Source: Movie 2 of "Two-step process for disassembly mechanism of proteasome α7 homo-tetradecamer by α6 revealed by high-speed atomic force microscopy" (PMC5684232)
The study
Purified human α7 self-assembles into a double ring of two stacked seven-subunit rings. Earlier work showed that adding α6 yields a complex of one α6 and seven α7. The authors use HS-AFM to film single molecules and ask how α6 and α7 assemblies interact.

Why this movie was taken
To observe α6 and α7 together directly. Wild-type α7 lies on APTES-treated mica in buffer; both double rings and single rings are present on this surface, single rings being about half as high. α6, a monomer in solution, is added to the buffer during imaging to 1 µM; whether the clip includes the moment of addition is not stated. There is no fluorescent label: colour shows surface height, from black (low) through orange to white (high). Single panel, with a title overlaid at the start. Acquired at 2 frames per second (0.5 s per frame), played at 3x; no clock seen in the frames supplied. Scale bar 5 nm.

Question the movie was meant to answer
Does α6 bind to the α7 assemblies on the surface, and if so, to which forms, where, and for how long?

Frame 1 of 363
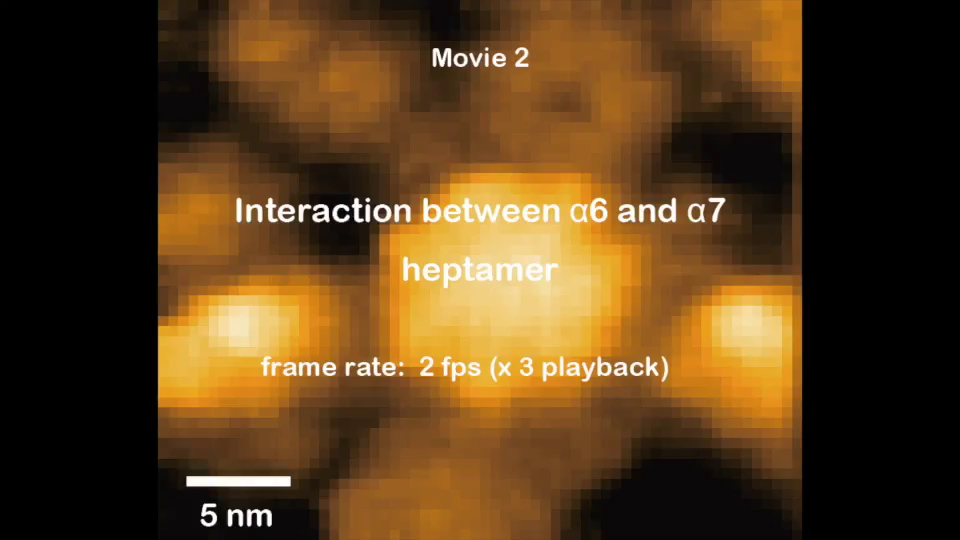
The proteins here are two subunits of the human 20S proteasome. In the cell, seven different α subunits (α1 to α7) form the ring that caps each end of the proteolytic barrel and gates substrate entry, so each subunit must find its correct neighbours. Purified α7 instead pairs with itself, closing into seven-membered rings that stack back to back as a double ring, while α6 stays monomeric. Earlier work found one α6 per seven α7, so α6 must somehow break up the double ring or capture a single one. The experiment asks which α7 form α6 binds, at what site and for how long.

At the start, the α7 assemblies lie crowded on the mica at two broad height levels. A tall particle about 12 nm across, wide enough for a heptameric ring, sits among much lower protein, with two other tall particles beside it. The tall ones are probably double rings. One low neighbour has a shallow central dip, as expected of a single ring seen face-on with its pore upward. The tall particle shows no resolved pore, although the title covers part of it. Without a height scale, I cannot exclude a single ring already carrying α6, and no binding can be judged from one frame.

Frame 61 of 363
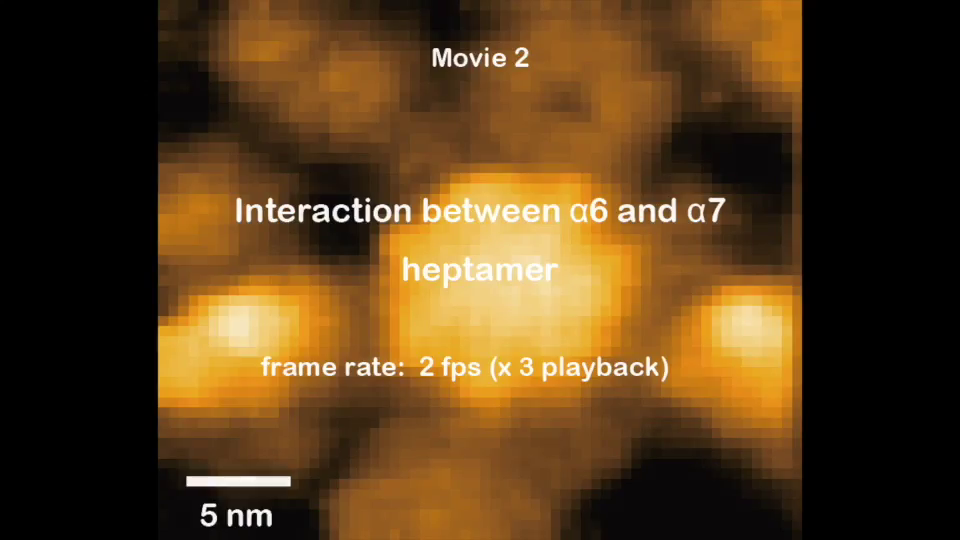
The α7 assemblies and any α6 show no change here, but this says nothing about how stable they are. Every particle keeps exactly the same outline and height pattern, down to the grain within each one. Separate scans of protein in buffer would differ at least slightly through thermal motion and tip noise, so this is almost certainly one scan held still beneath the title.

The interval therefore cannot count as time without binding, nor as evidence that the tall particles are long-lived. If α6 visits a ring only briefly, its dwell time has to be counted from the first real rescan. The useful test then will be whether the tall central particle drops to the level of its low neighbours and exposes a pore, as a single ring losing α6 might, or stays tall, as expected of an intact double ring. For now both identities remain open.

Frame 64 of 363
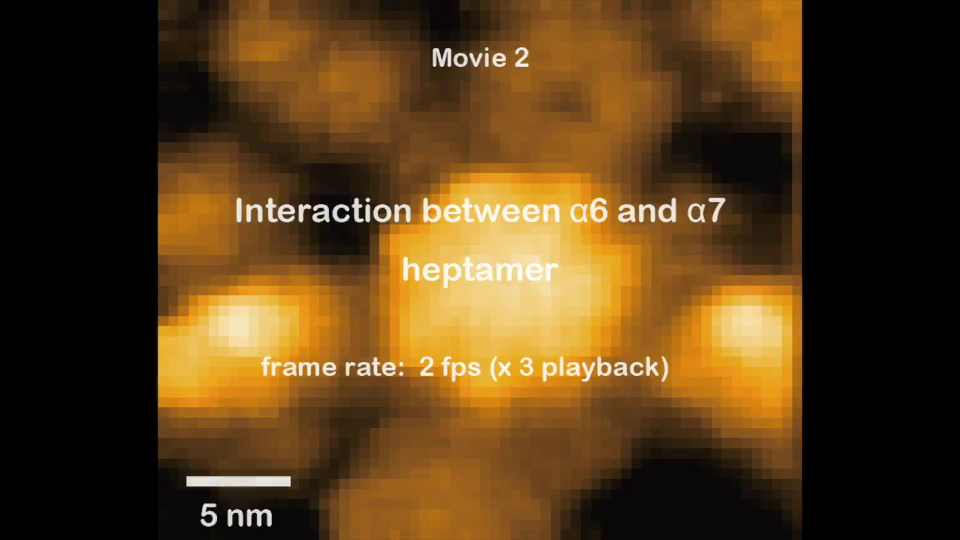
The α7 assemblies again show no change: the tall central particle, its two tall neighbours and the low ring with the central dip keep the same outlines and height pattern. Only the title is starting to fade, so this is still the same held scan, and no binding or release of α6 can be read from it.

The title does name the partner as the α7 heptamer, a seven-subunit single ring, rather than the double ring. This makes my first guess that the tall particles are double rings less secure, at least for the central one, which could be a single ring with α6 already seated over its pore. The label gives the authors' reading and is not evidence of binding. A central particle that falls to the low level and shows a pore in later scans would support it.

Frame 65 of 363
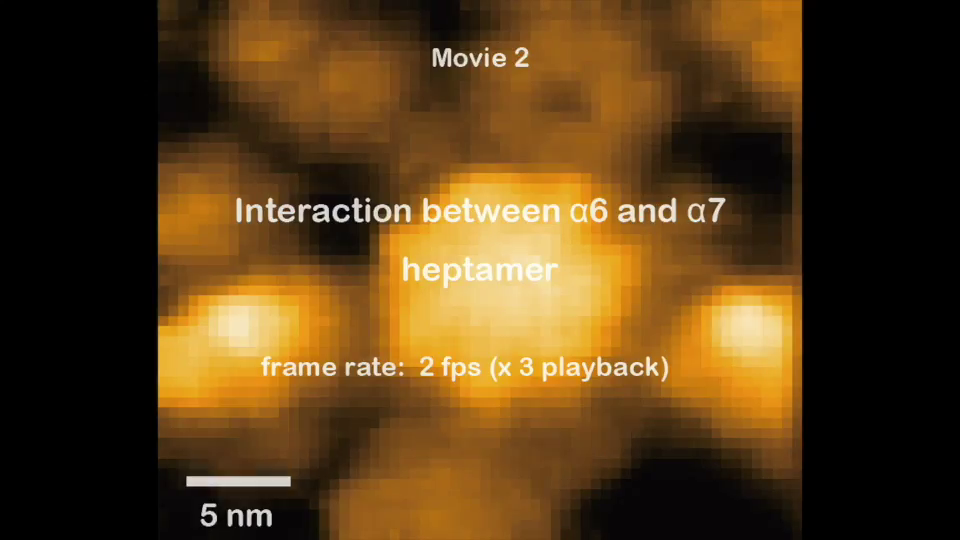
The α7 assemblies and any bound α6 did not visibly change. The central particle, its two tall neighbours and the low ring with its central dip keep the same outlines and height steps. A new scan begins to show here, but only faintly, because the opening image still covers it as it fades. Real time therefore starts to run, yet a single half-second step seen this weakly says little about the stability of either α7 form.

The view does sharpen one question. Each tall neighbour rises to a small off-centre peak only about 2 to 4 nm across, roughly the size of a single α subunit, whereas the central particle is high across a broad, ring-sized top. Those small peaks could be α6 sitting on α7, but a tilted ring or a particle cut off by the edge of the scan would look similar. Only a peak that appears or disappears between real scans, while the ring beneath stays put, would point to α6 binding or leaving.

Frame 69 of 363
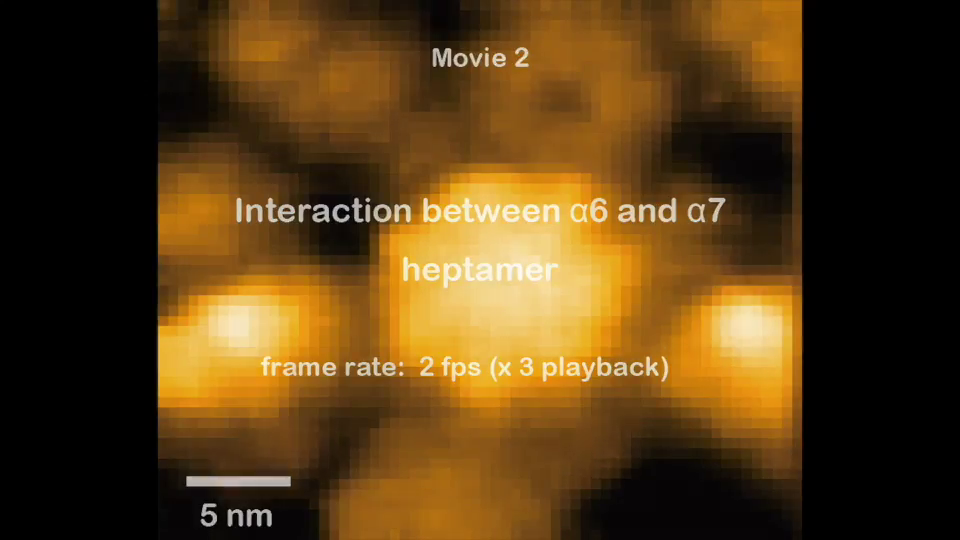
The α7 assemblies show no binding or release of α6 over this interval. The broad central particle, the off-centre peaks on its two tall neighbours and the dip in the low ring all keep their place and relative height. The opening image is dissolving into the second scan, so faint shading differences, such as the slight gain on one neighbour's peak, are that scan emerging and not a subunit moving.

The peaks, the tall poreless centre and the open low ring therefore recur in a second scan, about 0.5 s after the first. That is too short to tell α6 held on a ring from a fixed part of the particle, and the central particle's unchanged height fits a double ring and a single ring carrying α6 equally well.

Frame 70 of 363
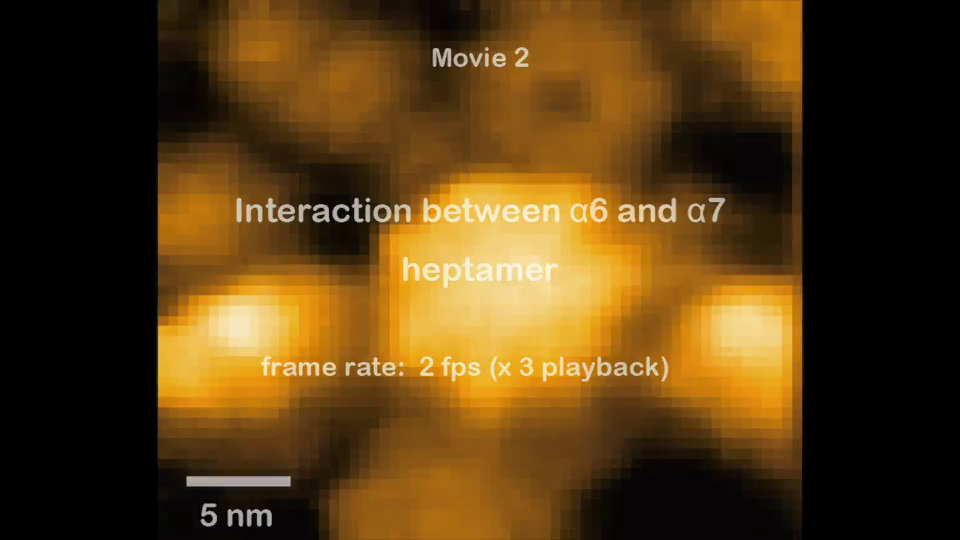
The central α7 particle is still tall and poreless in a third distinct scan, about 1 s after the first, so if it is a single ring carrying α6, α6 has not left. An intact double ring would look the same.

Its outline did change. A shoulder now reaches toward the tall neighbour with the peak near the scan edge, while the flank just beside it draws in by roughly 1 nm and the gap there deepens. The opening image is still fading over this scan, so the true change is larger than it looks. It remains less than a whole α subunit, so I read it as the particle tilting or rocking on the mica, or as variation in tip contact. A loosely seated α6 shifting on the ring is possible but unsupported by a single step.

Both neighbours keep their off-centre peaks, and the low ring keeps its central dip, more clearly than before. The ring is therefore open, and nothing has settled on it so far.

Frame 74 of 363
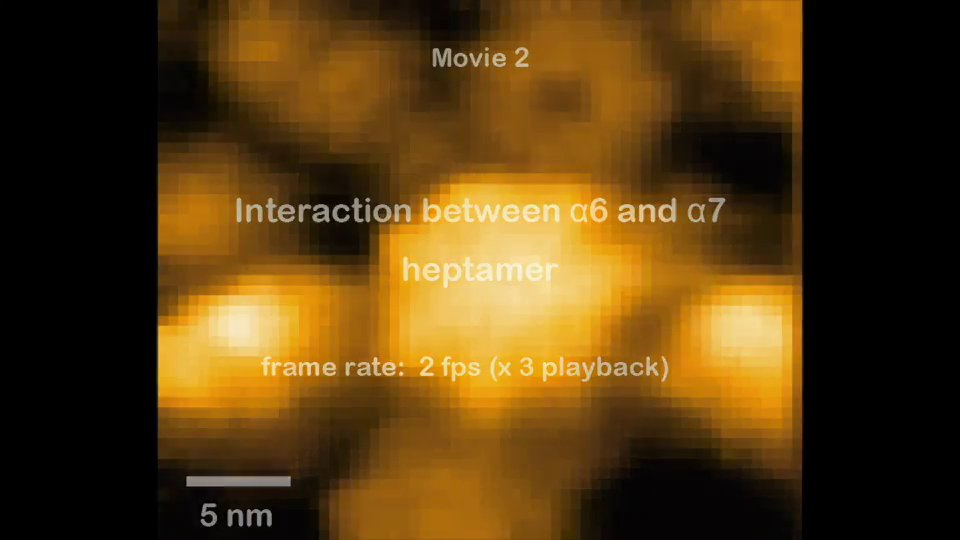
The α7 assemblies show no binding or loss of α6 here. The central particle stays tall and poreless, its drawn-in flank stays drawn in, both neighbours keep their off-centre peaks and the low ring keeps its dip. This is the single scan that first appeared at the last note, held on screen while the opening image and its title go on fading over it.

The hold does help in timing the molecules. At least five consecutive movie frames share one 0.5 s scan, as expected if a 2 scans per second recording, played at 3x, is shown at about 30 frames per second. An α6 visit therefore has to be counted in distinct scans, because counting each movie frame as 0.5 s would overstate its dwell time about fivefold. It also means the central particle's change of outline rests on one scan, so whether it was rocking, tip noise or a shifting α6 remains open until the next one.

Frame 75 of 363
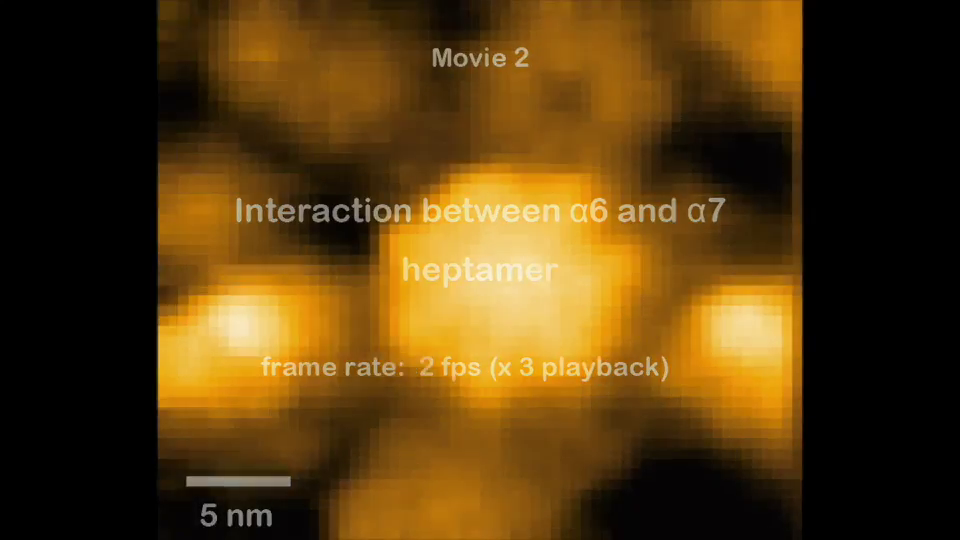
The central α7 particle survives another real scan at full height, still without a pore, so no α6 has visibly left it and none has clearly arrived. Its outline has shifted again: the shoulder reaching toward the tall neighbour at the scan edge pulls back by up to about 1 nm, and the particle looks rounder. With a different part of the edge moving each time while the broad top stays high, a particle rocking on the mica or varying tip contact fits better than a subunit leaving. An α6 shifting loosely on a ring remains possible.

The low ring's dip is shallower but still recognisable, and without a raised peak there I would not call this α6 capping the pore. Both tall neighbours keep their off-centre peaks for a fourth distinct scan, roughly 1.5 s of real time, which is too short to separate stable structure from bound α6. This rescan, five movie frames after the last, supports the timing proposed earlier.

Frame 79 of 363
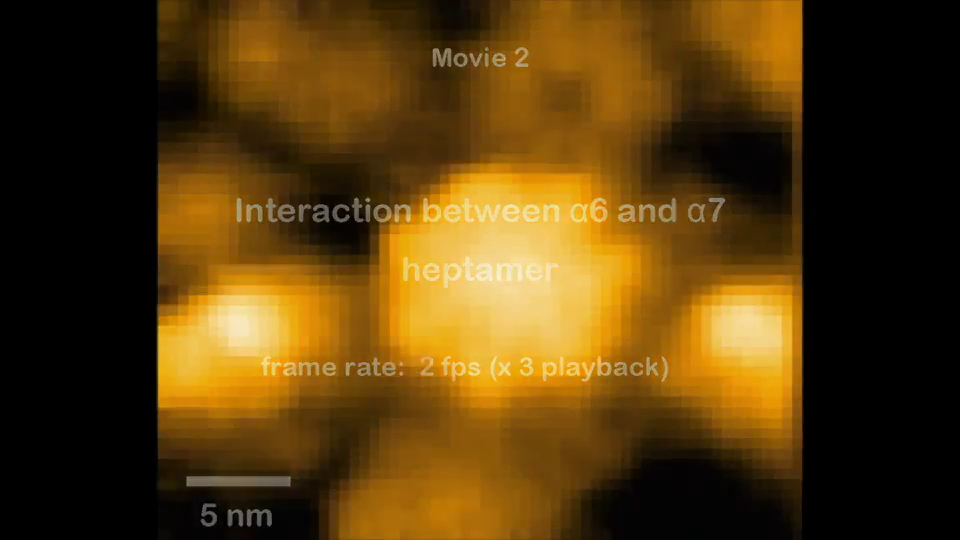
The α7 assemblies show no binding or release of α6 here. The central particle keeps its rounder outline and tall, poreless top, both neighbours keep their off-centre peaks, and the low ring keeps its shallow dip. This is the fourth distinct scan still held on screen as the opening image fades from it, so it adds no dwell time for any bound α6.

The shallower dip in the low ring still rests on a single scan. Variation in how far the tip reached into the pore could explain it as well as any change in the ring.

A second hold of at least five movie frames supports counting one scan per five frames. On that count only about 1.5 s of real time has been sampled, too little to tell an intact double ring from a single α7 ring holding α6 for seconds.

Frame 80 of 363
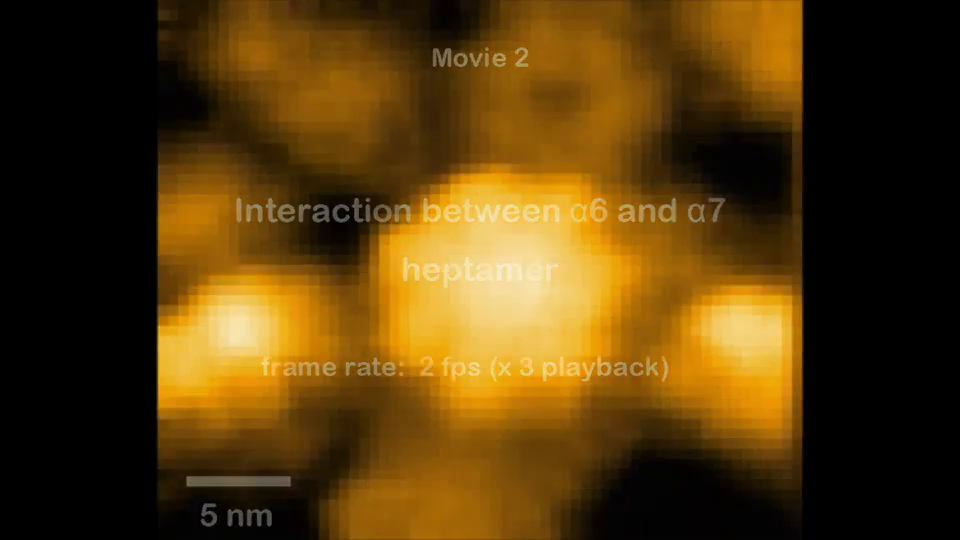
The central α7 particle comes through a fifth distinct scan still tall and poreless, so about 2 s of real time has passed without a visible gain or loss of α6. Its flank toward the neighbour with the sharpest peak spreads outward again by well under 1 nm, while the opposite shoulder softens slightly. These small edge changes, going back and forth, favour rocking or variable tip contact over loss of a subunit.

The particle's highest part now looks more concentrated near its middle. An α6 seated over the pore of a single ring could give such a summit, but so could the tilt of a double ring, and the title still crosses it.

The low ring's central dip is clearer again, so its earlier shallowing was probably variation in how well the tip sampled the pore. That makes this ring the best nearby candidate for an open, unoccupied α7 heptamer. Both tall neighbours keep their off-centre peaks, still of uncertain identity.

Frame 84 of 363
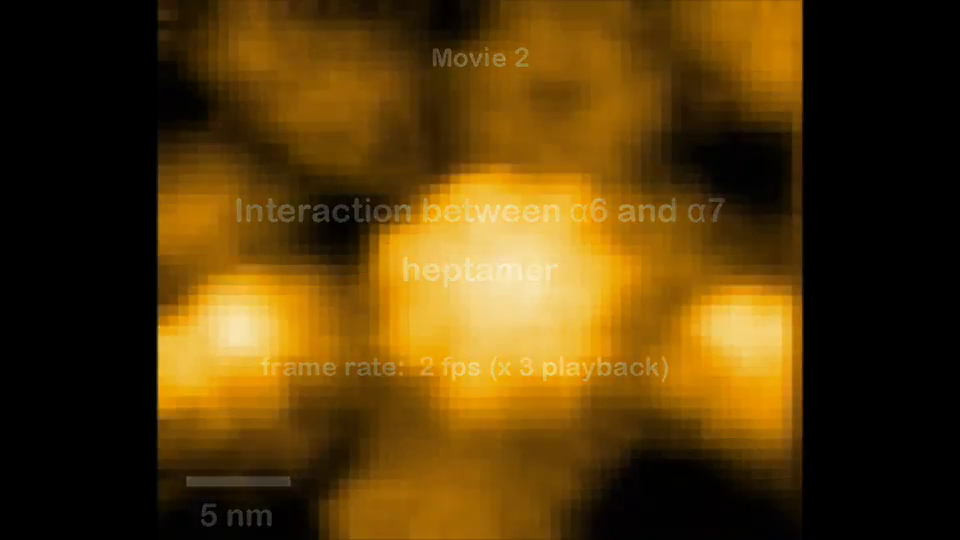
The α7 assemblies show no binding or release of α6 here. The central particle, the off-centre peaks on its two tall neighbours and the dip in the low ring keep the same height pattern while the opening image and title fade, so this is the fifth distinct scan held on screen. Sampled real time stays at about 2 s, and no dwell time can be added for any bound α6.

The fading does settle one small point. The central particle's highest part stays near its middle as the lettering over it weakens, so that summit belongs to the protein's measured height and not to the overlay. It still rests on one scan, and a tilted double ring or a single α7 ring with α6 over its pore would both fit. If the summit wanders in later scans, rocking or tip contact becomes likelier; if it stays over the centre and then vanishes to expose a pore, α6 leaving would be the better reading.

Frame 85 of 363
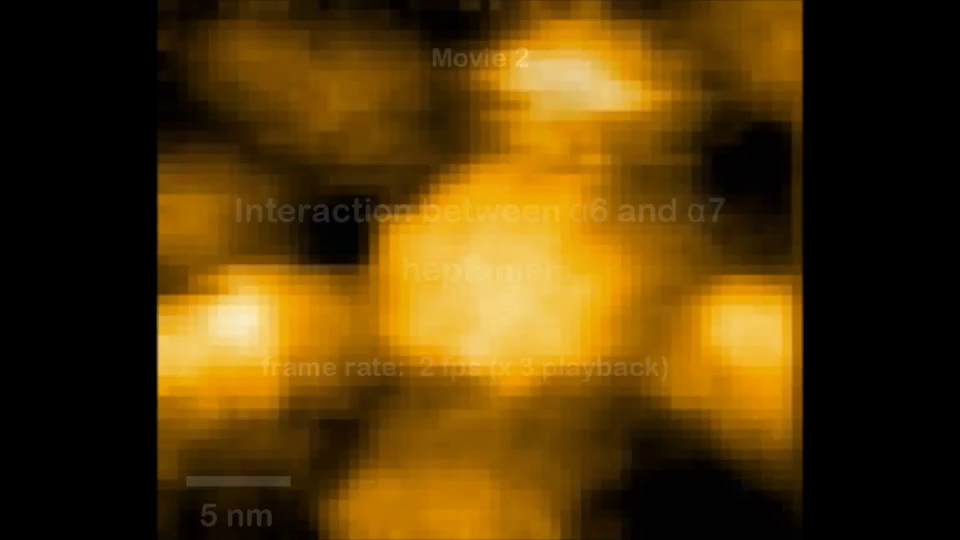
A protein has landed on the low α7 ring, the first event here that looks like α6 binding. Within one 0.5 s scan, the ring that showed an open pore gains a cap about as tall as the central particle, covering the site of the dip. The cap's brightest part is roughly 6 to 7 nm long and 3 nm across, plausible for one α subunit broadened by the tip and too small for a second whole ring. Its abrupt edge along the scan lines, with streaky height below, suggests that it moved or was only partly captured during the scan. This is probably α6 from solution sitting over or beside the pore of a single α7 ring, but a loose fragment pushed there by the tip remains possible, and its dwell time is unknown.

The central particle stays tall and poreless. Its summit no longer stays near the middle and its edges shift again, favouring rocking or tip contact over α6 fixed over a pore. Both tall neighbours keep their peaks.

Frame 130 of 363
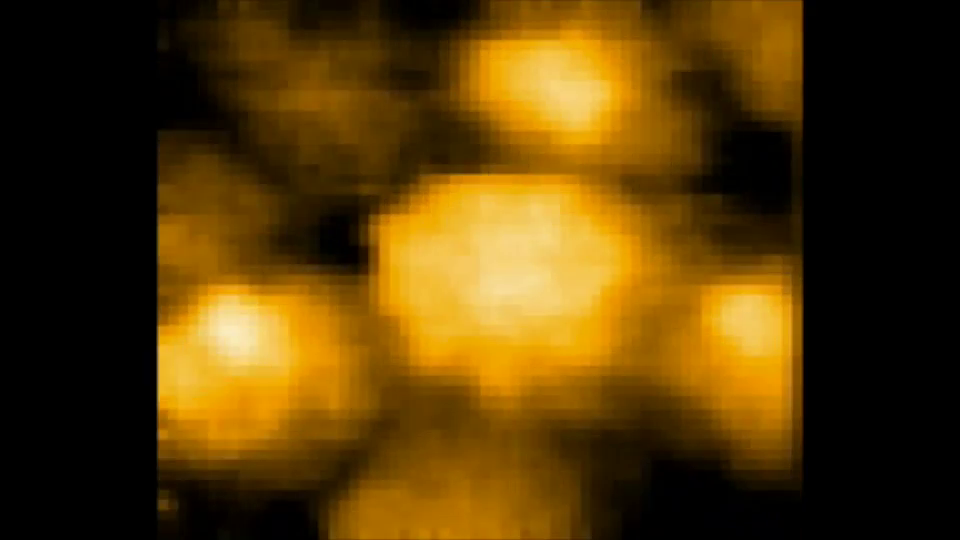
The protein that landed on the low α7 ring has stayed there. A cap of similar height appears in every scan sampled across about nine more, or roughly 4.5 s of real time, though a brief departure between them could be missed. A loose fragment swept by the tip would be unlikely to remain so long, so α6 held by the single ring is now the better reading, still without a label to prove it.

The bound protein is not rigid. It turns from compact to elongated or two-lobed, once leans across to touch the central particle, then pulls back and ends as a compact cap about 7 nm wide, with low protein showing beside it. This suggests α6 rocks or shifts on a flexible contact, probably off-centre, though the pore's position is now hidden.

The central particle stays tall and poreless, increasingly consistent with a double ring. The extra peak on the edge neighbour came and went with lateral drift of the field, so it is not another binding event.

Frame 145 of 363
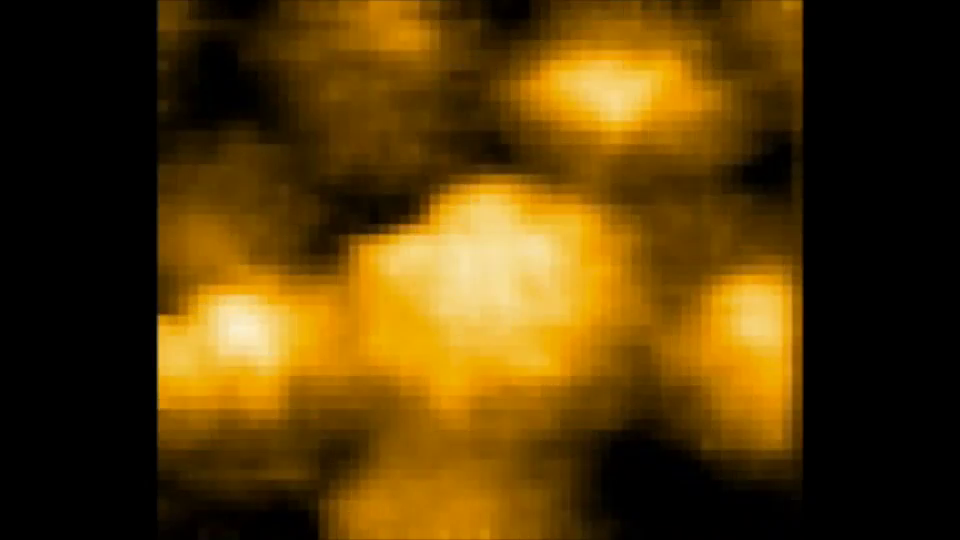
The protein on the single α7 ring, probably α6, is still bound after three more scans, taking its observed stay to about 6 s. It remains mobile: the cap goes from oblique to flatter and elongated, about 8 to 9 nm long, and shifts roughly 2 nm away from the central particle, more than its neighbours' peaks move. α6 pivoting on a loose, off-centre contact would explain this, although streaky scan lines also distort its shape.

In the last scan a faint rise also appears at the edge of another low α7 particle, perhaps a second protein arriving, but one scan cannot show that it is bound.

The neighbour with the sharpest peak draws in along one side by about 1.5 nm in a single scan and then partly recovers, while its peak stays. It was about this narrow during the earlier drift of the field, so tilting or scan-to-scan variation fits, and lost protein or a departing α6 need not be invoked.

The central particle stays tall and poreless while its edge becomes lobed and notched. My earlier note leaned too far toward a double ring, since a capped single ring can also stay tall for seconds.

